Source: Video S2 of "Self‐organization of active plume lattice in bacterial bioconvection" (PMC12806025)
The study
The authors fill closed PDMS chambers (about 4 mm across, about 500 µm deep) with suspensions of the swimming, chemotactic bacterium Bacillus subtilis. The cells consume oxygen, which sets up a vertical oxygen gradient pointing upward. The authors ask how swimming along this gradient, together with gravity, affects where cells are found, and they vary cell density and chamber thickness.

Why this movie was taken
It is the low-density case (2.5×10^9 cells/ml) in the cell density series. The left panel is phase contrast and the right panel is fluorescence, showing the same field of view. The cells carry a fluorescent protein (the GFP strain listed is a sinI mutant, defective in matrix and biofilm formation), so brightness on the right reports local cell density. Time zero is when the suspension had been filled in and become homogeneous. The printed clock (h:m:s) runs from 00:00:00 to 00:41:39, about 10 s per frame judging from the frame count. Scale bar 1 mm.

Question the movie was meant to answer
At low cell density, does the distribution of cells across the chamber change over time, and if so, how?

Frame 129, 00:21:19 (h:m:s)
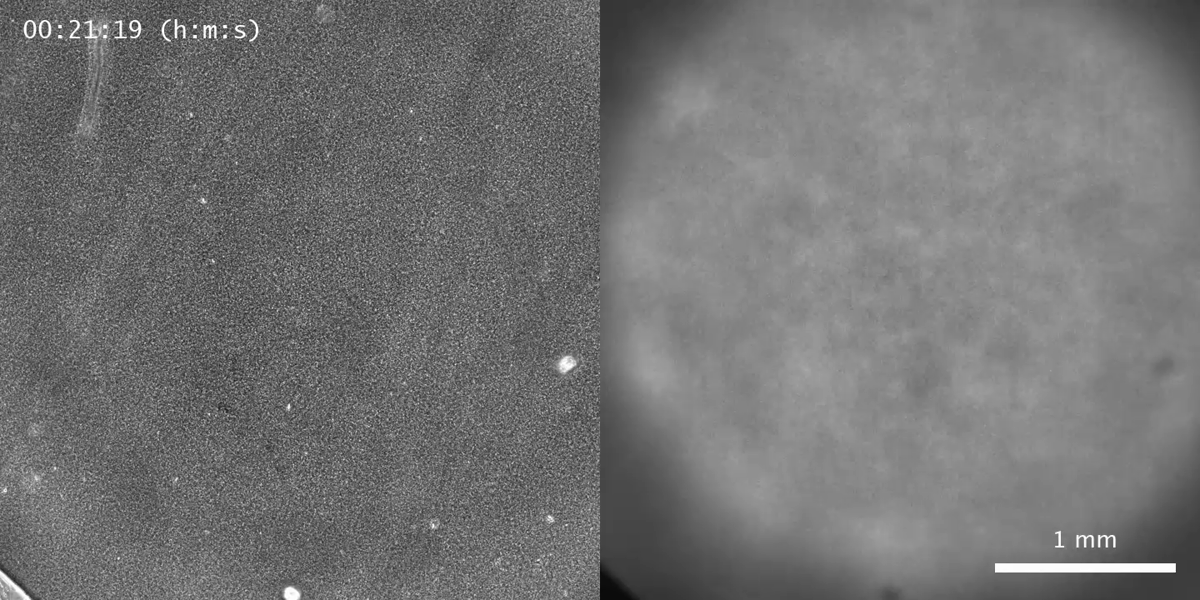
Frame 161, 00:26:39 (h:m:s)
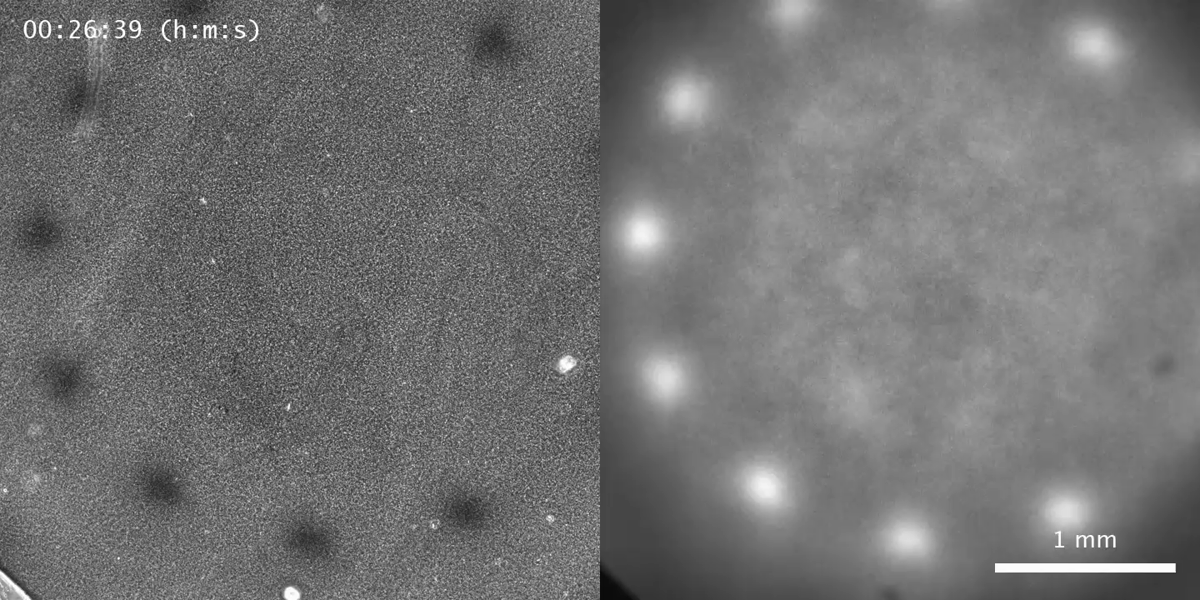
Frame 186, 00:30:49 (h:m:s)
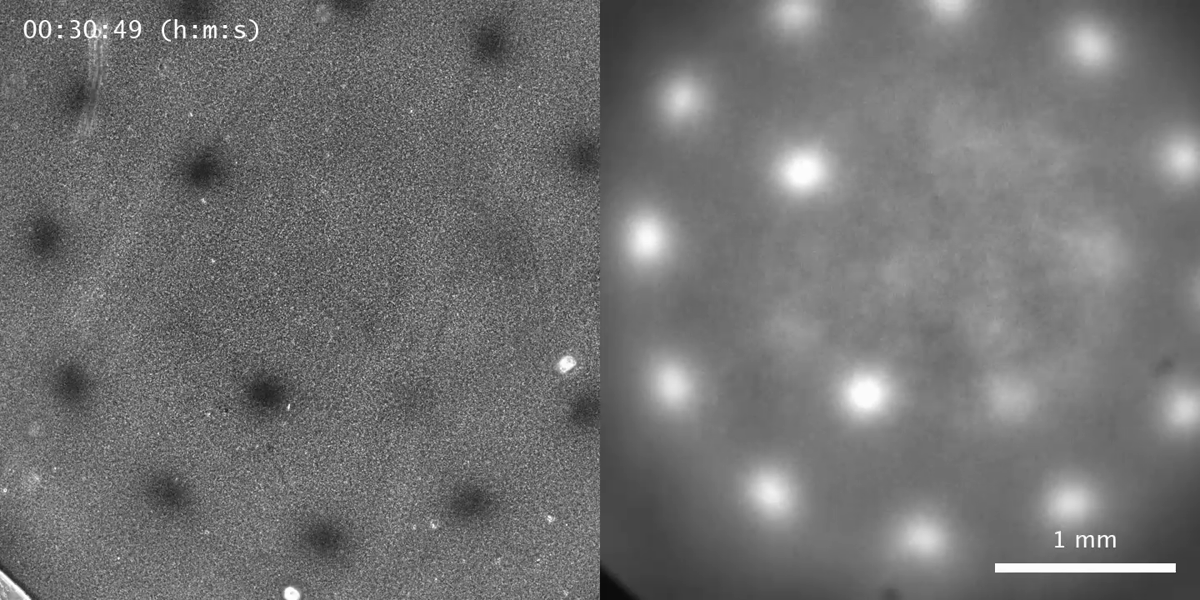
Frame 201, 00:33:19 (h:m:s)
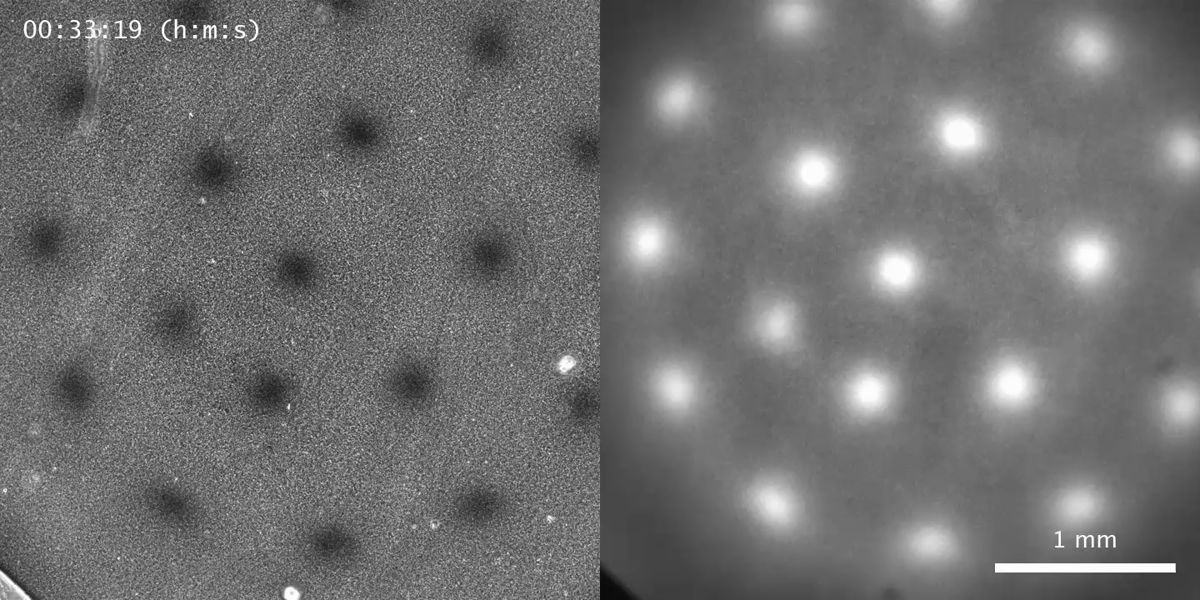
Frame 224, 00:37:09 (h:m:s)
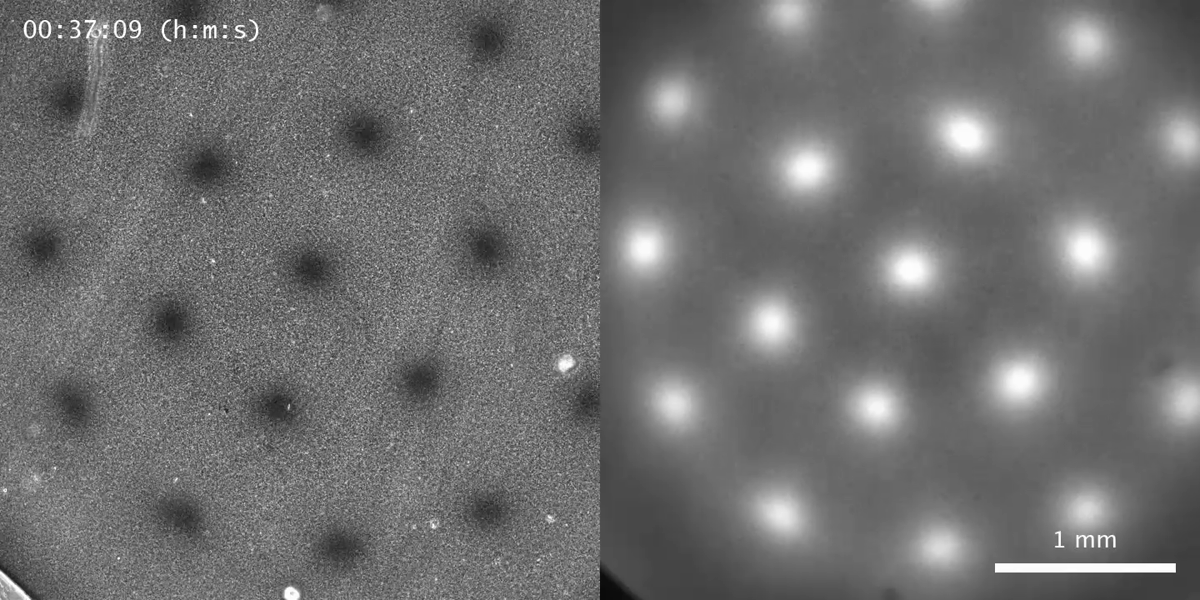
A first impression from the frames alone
The finished array looks like concentric shells of 1, 6 and 12 plumes, with the outer shell filled first. Seen: the interior ends with seven clusters, one near the centre and six around it at roughly similar distances. By about 30:49 the outer ring appears to hold about twelve, counting faint and partly cut-off clusters at the top and right edges. Inference: a 1+6+12 arrangement is how a hexagonal packing fits a round boundary. The first ring may fix the number of sites by its circumference divided by the preferred spacing, leaving an interior that holds exactly seven. The notes describe even spacing but not this shell order. It may be chance, because this is one run and some outer clusters are only glows at the edge.

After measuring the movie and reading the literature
Bacterial plumes form rings of 12, 6, 1
In one shallow round chamber, sinking columns of swimming bacteria settled as an outer circle of about twelve, six inside it and one near the middle; the circle formed first, and such numbers are what evenly spaced, mutually repelling objects in a disc would usually give.

When a thin layer of swimming Bacillus subtilis becomes top-heavy, cells fall in columns called plumes. The first reader saw these as shells of 1, 6 and 12, outer shell first. This is one run; no replicate or other chamber size exists to test the cause.

What is seen. Seven plumes lie inside a ring of twelve. Eleven of the twelve are clear; the last is a glow at the right edge that persists. Ten measurable ring plumes lie on a circle of radius 1.58 mm to within 2.5%, too round for a hexagon (7.2%). The ring came first: it reached half brightness at 22.2-28.5 min, the interior at 28.3-33.0 min. Phase contrast gives the same order, with ring frames 136-172 and interior frames 172-200. The ring spreads from the left round both ways. Inside it there is no shell-by-shell order, as the centre precedes two of the six.

Is it special? Nineteen repelling points in a simulated disc ended as 1/6/12 in 25 of 30 runs; random placement with only a minimum distance gave it in 0-4%. Regular spacing plus a round boundary therefore makes these numbers expected. Two results go against the reader's mechanism. Circumference over spacing predicts 13.4, not 12. And random filling inside 11, 12 or 13 ring sites gives 1+6 about equally often, near 30%. So the twelve sites do not fix the seven, and chance inside the ring remains possible.

What sets the ring is inferred. It stands 0.86 mm from the one visible piece of wall, about one plume spacing. In Video S1, at higher density, 14 of 30 detected plumes form an outer band about 0.6 mm from the wall at 0.5 mm spacing, with no 1/6/12. That favours a wall effect. However, the ring also follows the edge of the bright fluorescent disc present from the first frame, which may be lamp fall-off or a cell-poor wall zone. Moving the lamp spot, or leaving it off, would decide.

The paper reports hexagonal order, 740 um spacing and direct emergence. Its Fig 4D prints this run, with ring plumes alone at 25 min and the filled interior at 35 min. I found no description of shells, ring counts or ring-first filling. No bioconvection paper found gave shell numbers, but circular packing of nineteen discs is textbook geometry (from memory). This is a known kind of packing in a new material. Full-chamber replicates of varied diameter would show whether the counts are selected or lucky.

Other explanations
1. Chance: ring formed by the wall, interior filled by random births with an exclusion distance: 15%. For: 17-38% of fills give 1+6 at 0.65-0.69 mm, the observed minimum being 0.67. Against: 0-4% for the whole pattern without a ring. A single run cannot exclude it.
2. Ring placed by the fluorescence excitation spot, not the wall: 10%. For: the bright disc present from frame 1 (80% contour radius 1.75-1.78 mm) is concentric with the ring and lies ~0.2 mm outside it. Against: Video S1, phase contrast only in the movie, has an outer ring too, 0.55-0.59 mm from the wall; the disc may be a cell-poor wall zone, as Fig S1B suggests. Not separable here.
3. A true hexagonal crystal cut by the field: 4%. Against: 2.5% radial variation, not 7.2%.
4. Imaging artefact: 1%. Same plumes and same order in both channels.

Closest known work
Nearest opened: PMC12806025 (source): same run in Fig 4D; lattice, spacing, psi6; no shells or order of filling described. What is left as new is only the count per shell and the ring-first timing.
PMC10063821 (passages opened): Euglena spots in a closed 40 mm disc; spots counted and spaced; no shell numbers in the passages read.
PMC7419309 (passages opened): magnetotactic plumes whose final spacing scales with channel size; square capillary.
PMC12541401 (passages opened): confined E. coli core and shell set by boundary oxygen; no plumes.
PMC6288123 (search abstract only): colloids in droplets make closed shells at magic numbers; 3D, equilibrium.
From memory, not tested: curved hexagonal packings of 19 discs in a circle and 2D cluster shell tables. PMC11754595 (multispecies bioconvection) could not be opened.

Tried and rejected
'The ring of twelve fixes seven inside' not supported: 11, 12 or 13 ring sites give similar interiors in random filling. 'Circumference / spacing fixes the ring number' gives 13.4. Perfect hexagon rejected. Strict outer-to-centre order rejected: centre before two of the inner six. Ring fits at frames 201, 236 and 251 were spoiled by border and scale-bar peaks (SD 38-40 px) and not used. The first Video S1 detections included wall grain and were replaced by a stricter set, whose outer band was cut at r > 1.25 mm by choice. Wall arc too short to fit; only a lower bound used. A check stopped with a script error after its main-movie results, a check before any. The free-disc simulations depend on the disc radius chosen.

